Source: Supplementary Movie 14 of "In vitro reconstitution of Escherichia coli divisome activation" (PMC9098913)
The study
The authors put purified E. coli division proteins on glass-supported lipid bilayers and use TIRF microscopy to study how the membrane anchor FtsA, the filament-forming protein FtsZ and a peptide of FtsN behave together. There are no cells in these experiments.

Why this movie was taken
It uses wild-type FtsA whose membrane-binding helix was replaced by a His6 tag, so that it stays attached to Tris-NTA lipids; the amount of these lipids sets its density. Columns, left to right: 0.6, 0.8, 1.0, 1.5 and 2.0% Tris-NTA lipids. Top row: Alexa488-FtsZ (grey), 1.25 µM. Bottom row: Cy5-FtsA WT-His6 (green) in the same column. Unbound FtsA was washed off before FtsZ was added. Stated acquisition is one frame per 2 s. Clocks are printed only in the first two columns; both start at 00:00 but end at different values (02:28 and 07:34 min), so the columns may not share one time base. Whether 00:00 is the moment of FtsZ addition is not stated. Scale bars 5 µm.

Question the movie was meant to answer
How are FtsZ and FtsA WT-His6 distributed on the membrane relative to each other over time, and does this depend on Tris-NTA lipid density?

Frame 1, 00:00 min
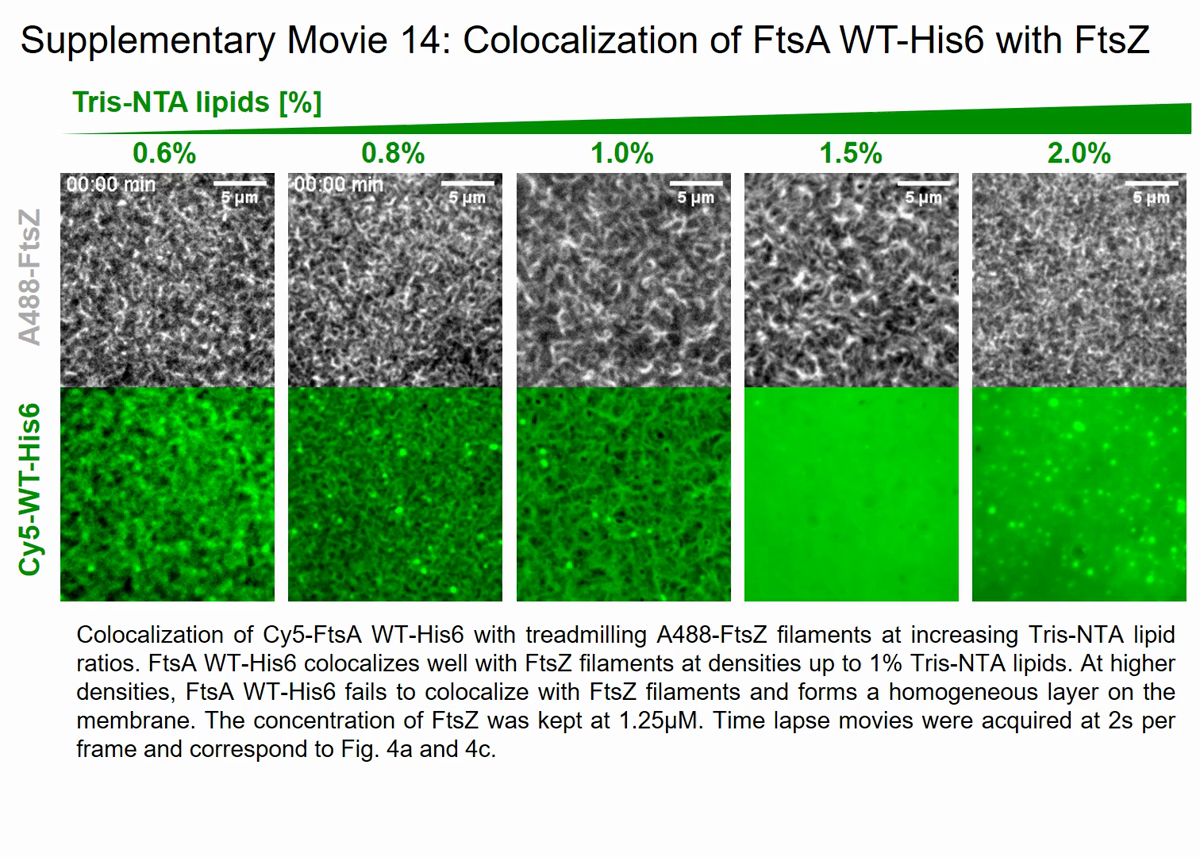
The system is the membrane-anchoring step of E. coli division, rebuilt without cells. FtsZ, a tubulin homologue, forms GTP-dependent filaments that treadmill, gaining subunits at one end and losing them at the other. FtsZ cannot bind lipid itself, so its C-terminal tail docks onto FtsA, an actin homologue that normally cycles on and off the membrane through an amphipathic helix. Here the His6 tag holds FtsA on Tris-NTA lipids, so the experiment asks whether FtsA still gathers under filaments as its density rises.

FtsZ has already assembled on all five membranes as dense meshworks of short, curved filaments or bundles, so FtsA recruits it at every density. The mesh looks coarser at 1.0 and 1.5% than at the other densities. FtsA is patterned at 0.6 to 1.0%. At 0.6% its blotches lie along the FtsZ strands, and at 0.8% its fine grain does so more loosely, as capture by filaments would produce. At 1.0% FtsA forms a clear network, but its strands do not coincide with the FtsZ strands shown above it; the two panels may not show the same membrane area. At 1.5% FtsA forms a nearly even layer despite distinct FtsZ filaments, and at 2.0% a nearly even layer with bright spots, possibly aggregates. FtsA may outnumber filament binding sites, or crowding and self-assembly may limit its rearrangement; display scaling could also hide weak enrichment. A single frame cannot show treadmilling.

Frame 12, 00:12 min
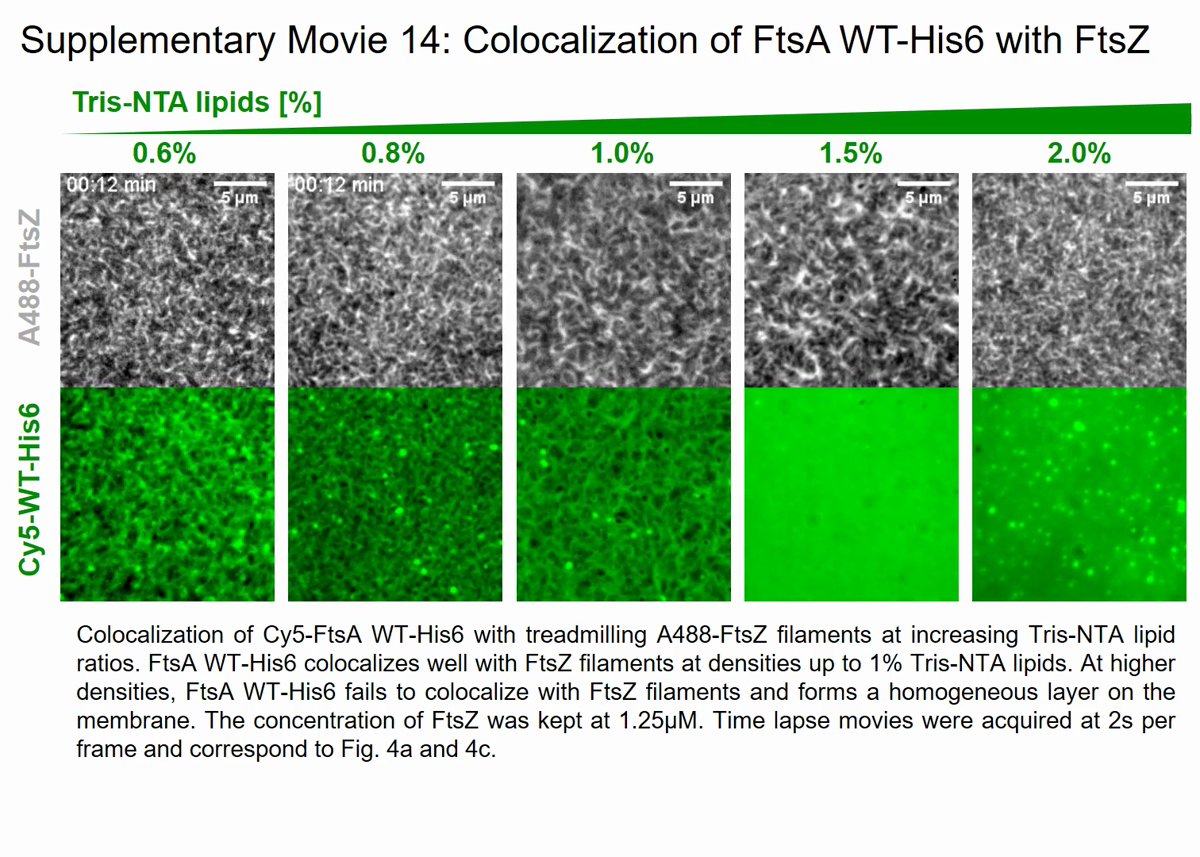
FtsZ is turning over its meshwork while keeping overall coverage about constant, so this looks like steady-state remodelling rather than net assembly. At 0.6, 0.8, 1.0 and 2.0%, roughly half of the fine pattern is redrawn over these 12 s. In similar reconstitutions FtsZ treadmills at about 50 nm per second and half of its subunits exchange in about 8 s (PMC6917738), enough to shift a filament by roughly one mesh spacing in that time. These snapshots don't resolve direction, so treadmilling is inferred. At 1.5% most strands keep their places, so a coarser mesh holds its form longer there, unless that column runs on a different clock.

FtsA rearranges with FtsZ at 0.6%, where its pattern also becomes finer although FtsZ's does not, which suggests focus in the FtsA channel. His6-anchored FtsA probably diffuses in the bilayer and is repeatedly recaptured as filaments grow and shrink. FtsA's pattern changes less than FtsZ's at 0.6 to 1.0%, as if anchors are slower to redistribute than filaments. Bright FtsA spots stay put at 0.8, 1.0 and 2.0%, supporting immobile aggregates.

At 2.0%, FtsZ reorganizes over an FtsA layer that shows no matching change, so filament remodelling does not require visible FtsA patterning. Elapsed time in the unclocked columns is uncertain, so I wouldn't compare rates closely.

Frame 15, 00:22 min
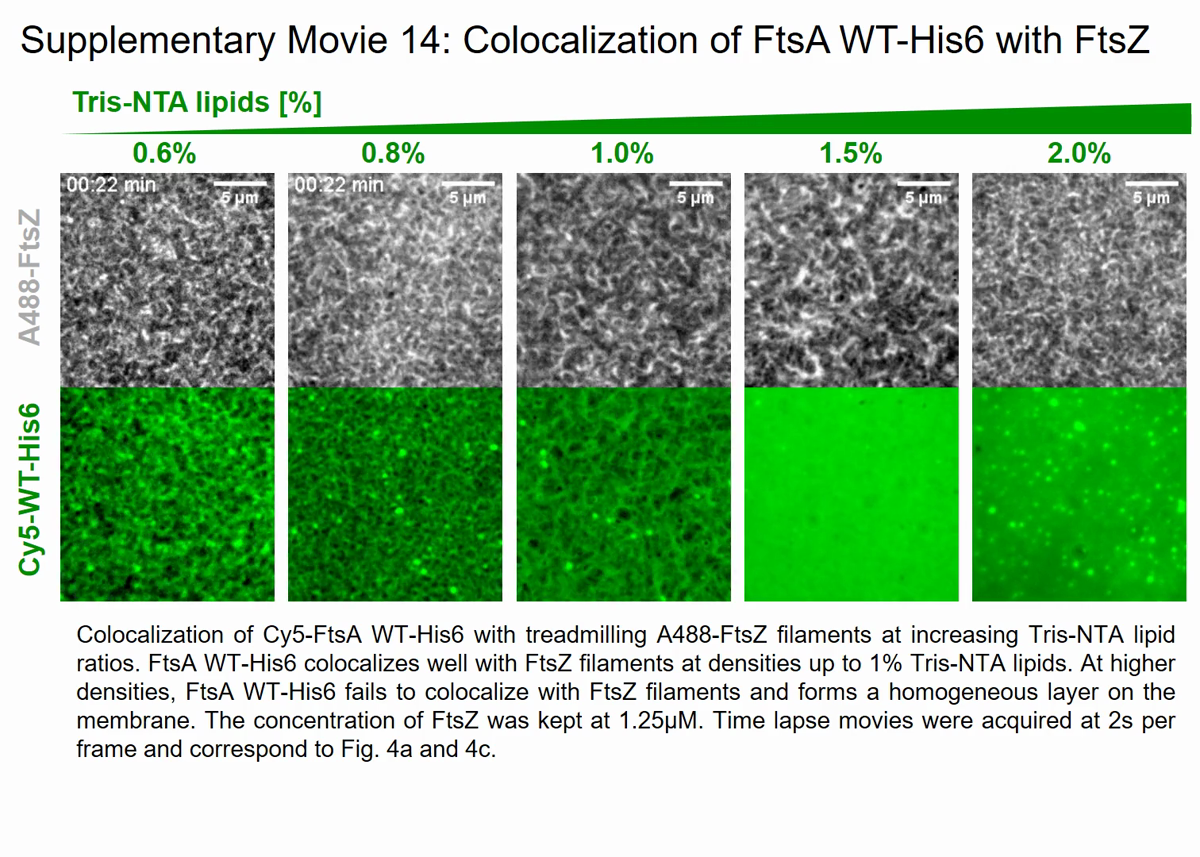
FtsZ keeps exchanging filaments on all five membranes without clearing any of them, so the mesh persists while part of it turns over. At 0.8%, short segments give way to a more continuous web, and FtsZ signal between the strands rises markedly, perhaps from more filaments below the resolution limit, though a focus or background shift would look similar. At 1.5%, most of the web stays recognizable over these 10 s, including thick bundles near the lower edge, while finer filaments around them change. Bundles can outlast their subunits if several overlapping filaments are replaced at different times.

FtsA keeps its pattern along the FtsZ strands at 0.6 and 0.8%, which fits continued recapture. At 0.6% it goes on sharpening while FtsZ's texture does not, so refocusing of the FtsA channel is the likelier cause. At 1.0%, FtsA stays network-like without tracing the FtsZ strands shown, and a second FtsA-poor patch darkens beside one already present, a local loss of anchors or a membrane defect. At 1.5 and 2.0%, FtsA remains a nearly even layer, and the spots at 2.0% hold their places, so continued FtsZ remodelling still does not visibly pattern it.

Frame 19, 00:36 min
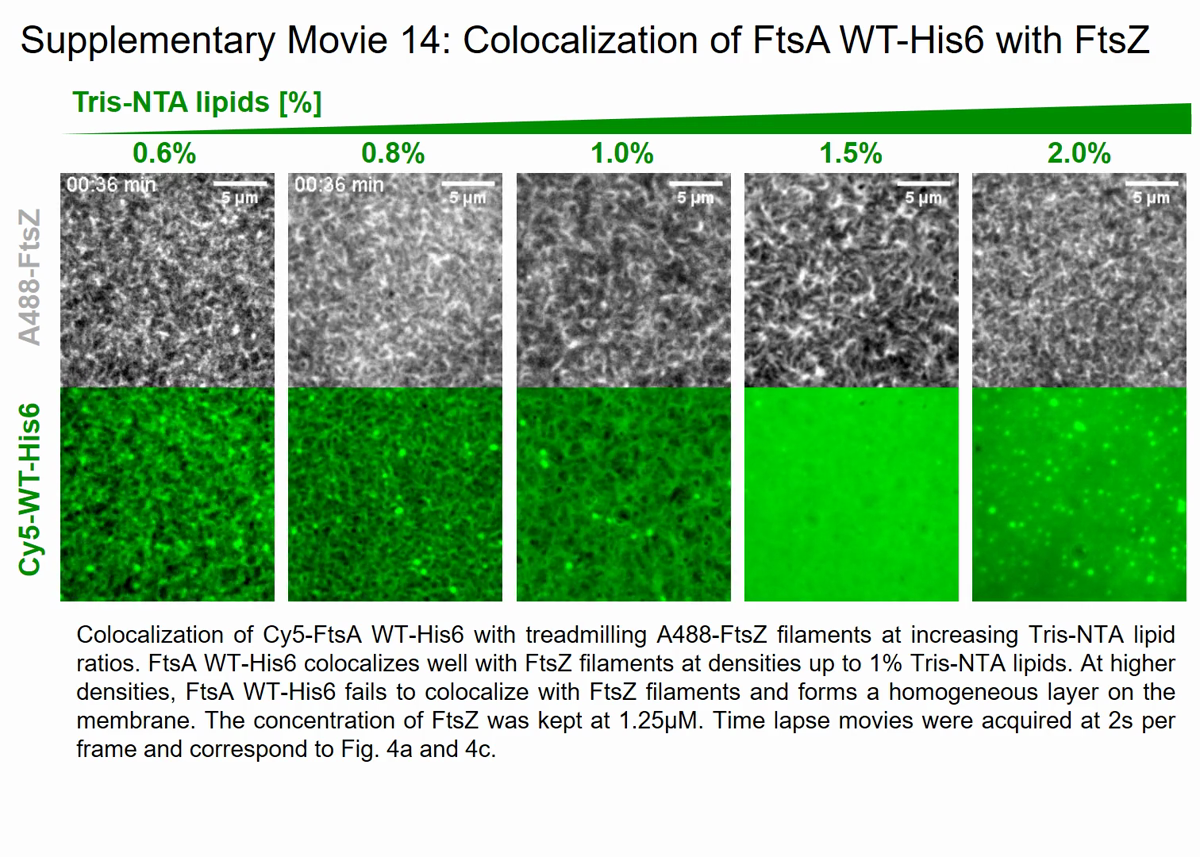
FtsZ signal between the strands at 0.8% climbs to a peak, leaving a bright haze through which longer, curved strands show. Unresolved filaments may be accumulating above or among the strands, but FtsA's overall signal rises slightly with it, so a focus or background shift may contribute. FtsA's thread-like grain follows FtsZ's strands about as well as before, around its fixed bright spots, so the haze has no counterpart in the anchor pattern. One bright FtsZ bundle persists for about 10 s amid changing neighbours, so turnover is uneven across the mesh.

At 0.6%, both proteins keep rearranging together; more than half of FtsZ's fine pattern is redrawn in 14 s, yet FtsA stays aligned with it, as expected if mobile anchors are continually recaptured. FtsA remains reticular at 1.0%.

At 1.5%, FtsZ thins the thick, curved bundle near the lower edge while most of the surrounding mesh keeps its layout. Subunit loss or separation of bundled filaments could explain this. FtsA beneath looks even, and at 2.0% it keeps its even layer and stationary spots, so FtsZ remodelling there leaves no visible imprint on dense FtsA.

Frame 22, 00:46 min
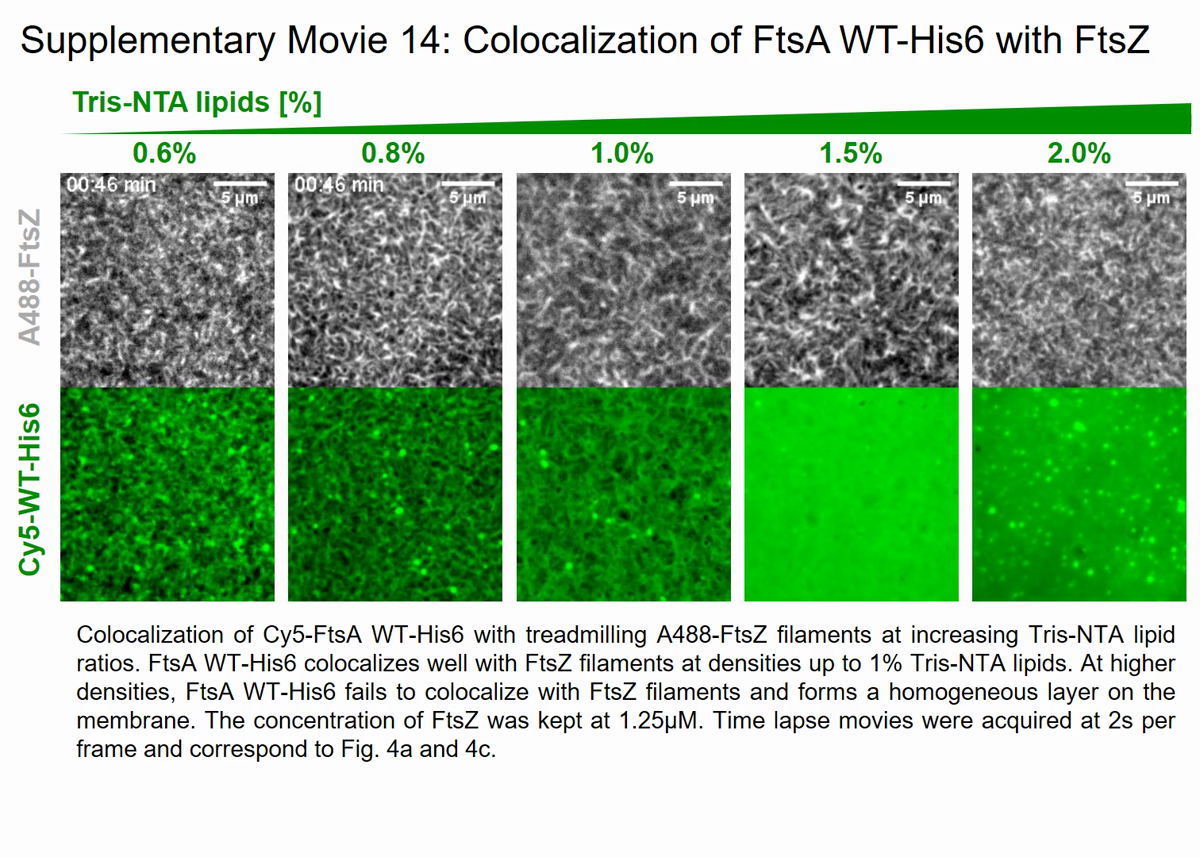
At 0.8%, FtsZ now stands out as a sharply defined web of short, curved strands because the signal between them has fallen. The haze is still strong at 00:38, weaker by 00:42 and mostly gone by 00:46, so the rise between strands was temporary. FtsA's overall signal steps down in the same few seconds and its threads become slightly crisper. A change shared by both proteins points to focus or background rather than to depolymerization of a hidden FtsZ pool, although that could contribute. The strands themselves mostly keep their places across the change, so the mesh is the same one seen more clearly, and I wouldn't read it as stronger co-assembly.

At 1.0%, FtsZ shows more long, gently curved strands while FtsA stays reticular without tracing them. At 0.6%, both proteins still reshuffle together without a clear trend in FtsZ's architecture, and FtsA's pattern remains finer than at the start.

At 1.5%, FtsZ keeps most of its strands within a similarly open mesh above nearly even FtsA. At 2.0%, FtsZ remains finely meshed and the FtsA spots don't move, so dense FtsA still shows no visible filament imprint.

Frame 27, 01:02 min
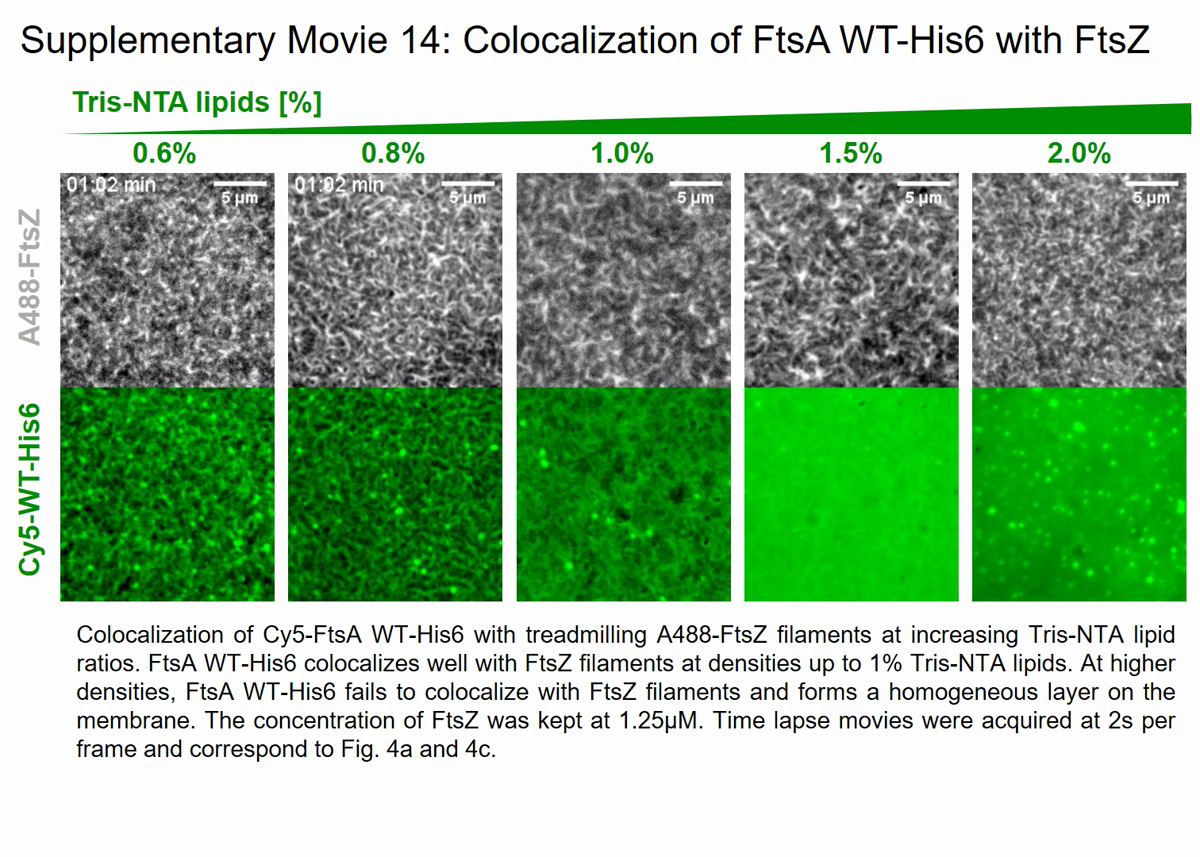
FtsZ at 0.8% is settling into strongly curved strands, some nearly closed into small loops, and most of them now keep their places for the 16 s interval. FtsA gathers more closely along these strands, so its thread-like network stands out better around its fixed spots. A filament web that moves less gives diffusing anchors longer to accumulate, which may be why the two patterns converge. FtsZ's curvature is probably intrinsic: membrane-targeted FtsZ forms dynamic curved swirls even without FtsA (PMC5979038). The loops here are too small and crowded to show whether subunits circulate around them. One bright, branched FtsZ bundle lasts through the interval, again showing uneven turnover.

FtsZ signal between strands at 0.8% has partly risen again, so the clearing at 00:46 looks like a fluctuation, perhaps in focus or background, rather than a lasting loss of filaments.

At 0.6%, both proteins keep reshuffling on a fine scale, with FtsA still aligned to FtsZ. At 1.0%, FtsA stays reticular around two small FtsA-poor patches, possibly local membrane defects. FtsZ still remodels at 1.5 and 2.0% without visibly imprinting the FtsA layer.

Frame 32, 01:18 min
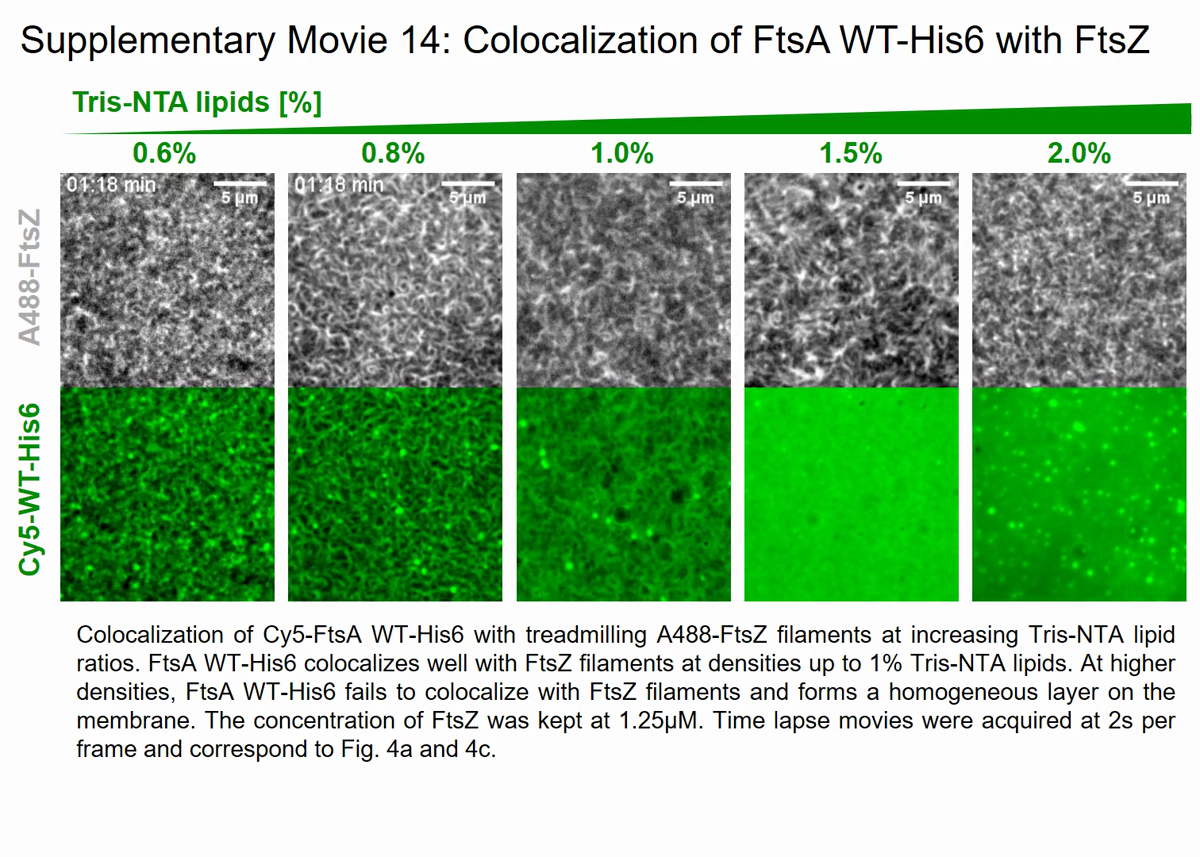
FtsZ at 0.8% holds most of its curved web in place over these 16 s: arcs and small, nearly closed loops remain common, and only a minority are reshaped. In similar reconstitutions half of the FtsZ subunits exchange in about 8 s (PMC6917738), so if turnover is comparable here, a strand probably outlasts its own subunits, with new ones added to intrinsically bent polymers that keep overlapping. FtsA's thread-like network follows these strands, consistent with anchors being continually recaptured.

Some sites look fixed. At 0.8%, a tiny FtsZ-free point stays put, and at 1.0% both FtsA-poor patches keep their positions while FtsZ above is largely redrawn. A gap in the mesh should have filled or moved as filaments exchanged, so I favour local membrane defects for the patches.

At 0.6%, both proteins reshuffle together without a trend and much faster than at 0.8% on the same printed clock. At 1.5%, FtsZ brightens in clusters near the lower edge while most of the mesh persists, and FtsA stays nearly even; at 2.0%, FtsA's even layer and fixed spots are unchanged.

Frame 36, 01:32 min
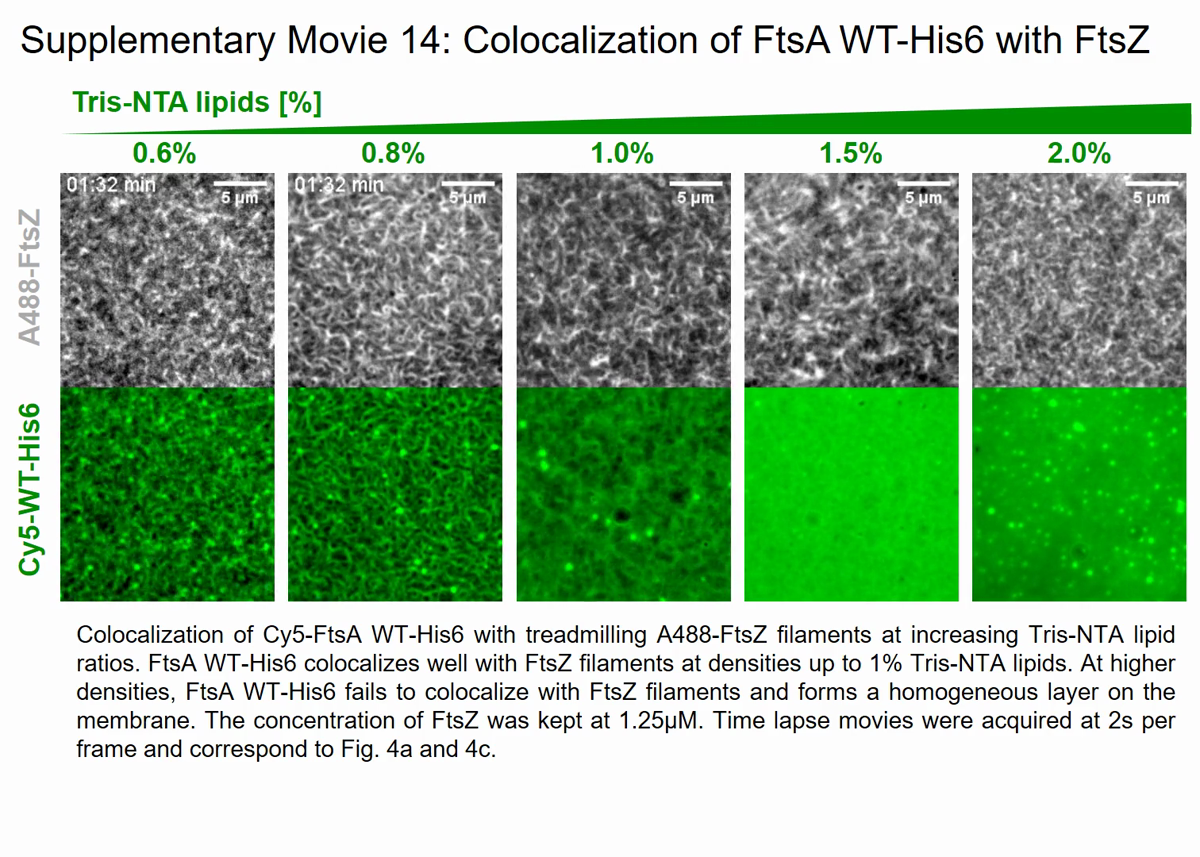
FtsZ at 1.0% is resolving from a hazy mesh into discrete, short curved strands. Its signal between strands falls progressively over the interval while coverage persists. Unresolved filaments may have depolymerized or joined the visible strands, though a focus or background shift could look the same. FtsA doesn't sharpen in parallel: it stays reticular, if anything slightly softer, so this isn't evidence of stronger capture. A bright FtsZ cluster appears near the lower edge and lasts several seconds without an obvious matching FtsA cluster. Both FtsA-poor patches stay in place, which still fits local membrane defects.

At 1.5%, FtsZ goes the other way: bright clusters soften and the gaps fill with haze, again over nearly even FtsA. One small FtsZ ring stays put around a dark centre, with an FtsA-poor dot at about the same place, so it probably outlines a defect rather than a treadmilling ring.

At 0.8%, FtsZ changes only a minority of its strands in 14 s, and FtsA stays aligned with them. A small FtsZ loop is taking shape beside the stationary FtsZ-free point. At 0.6%, both proteins keep reshuffling; at 2.0%, FtsA is unchanged.

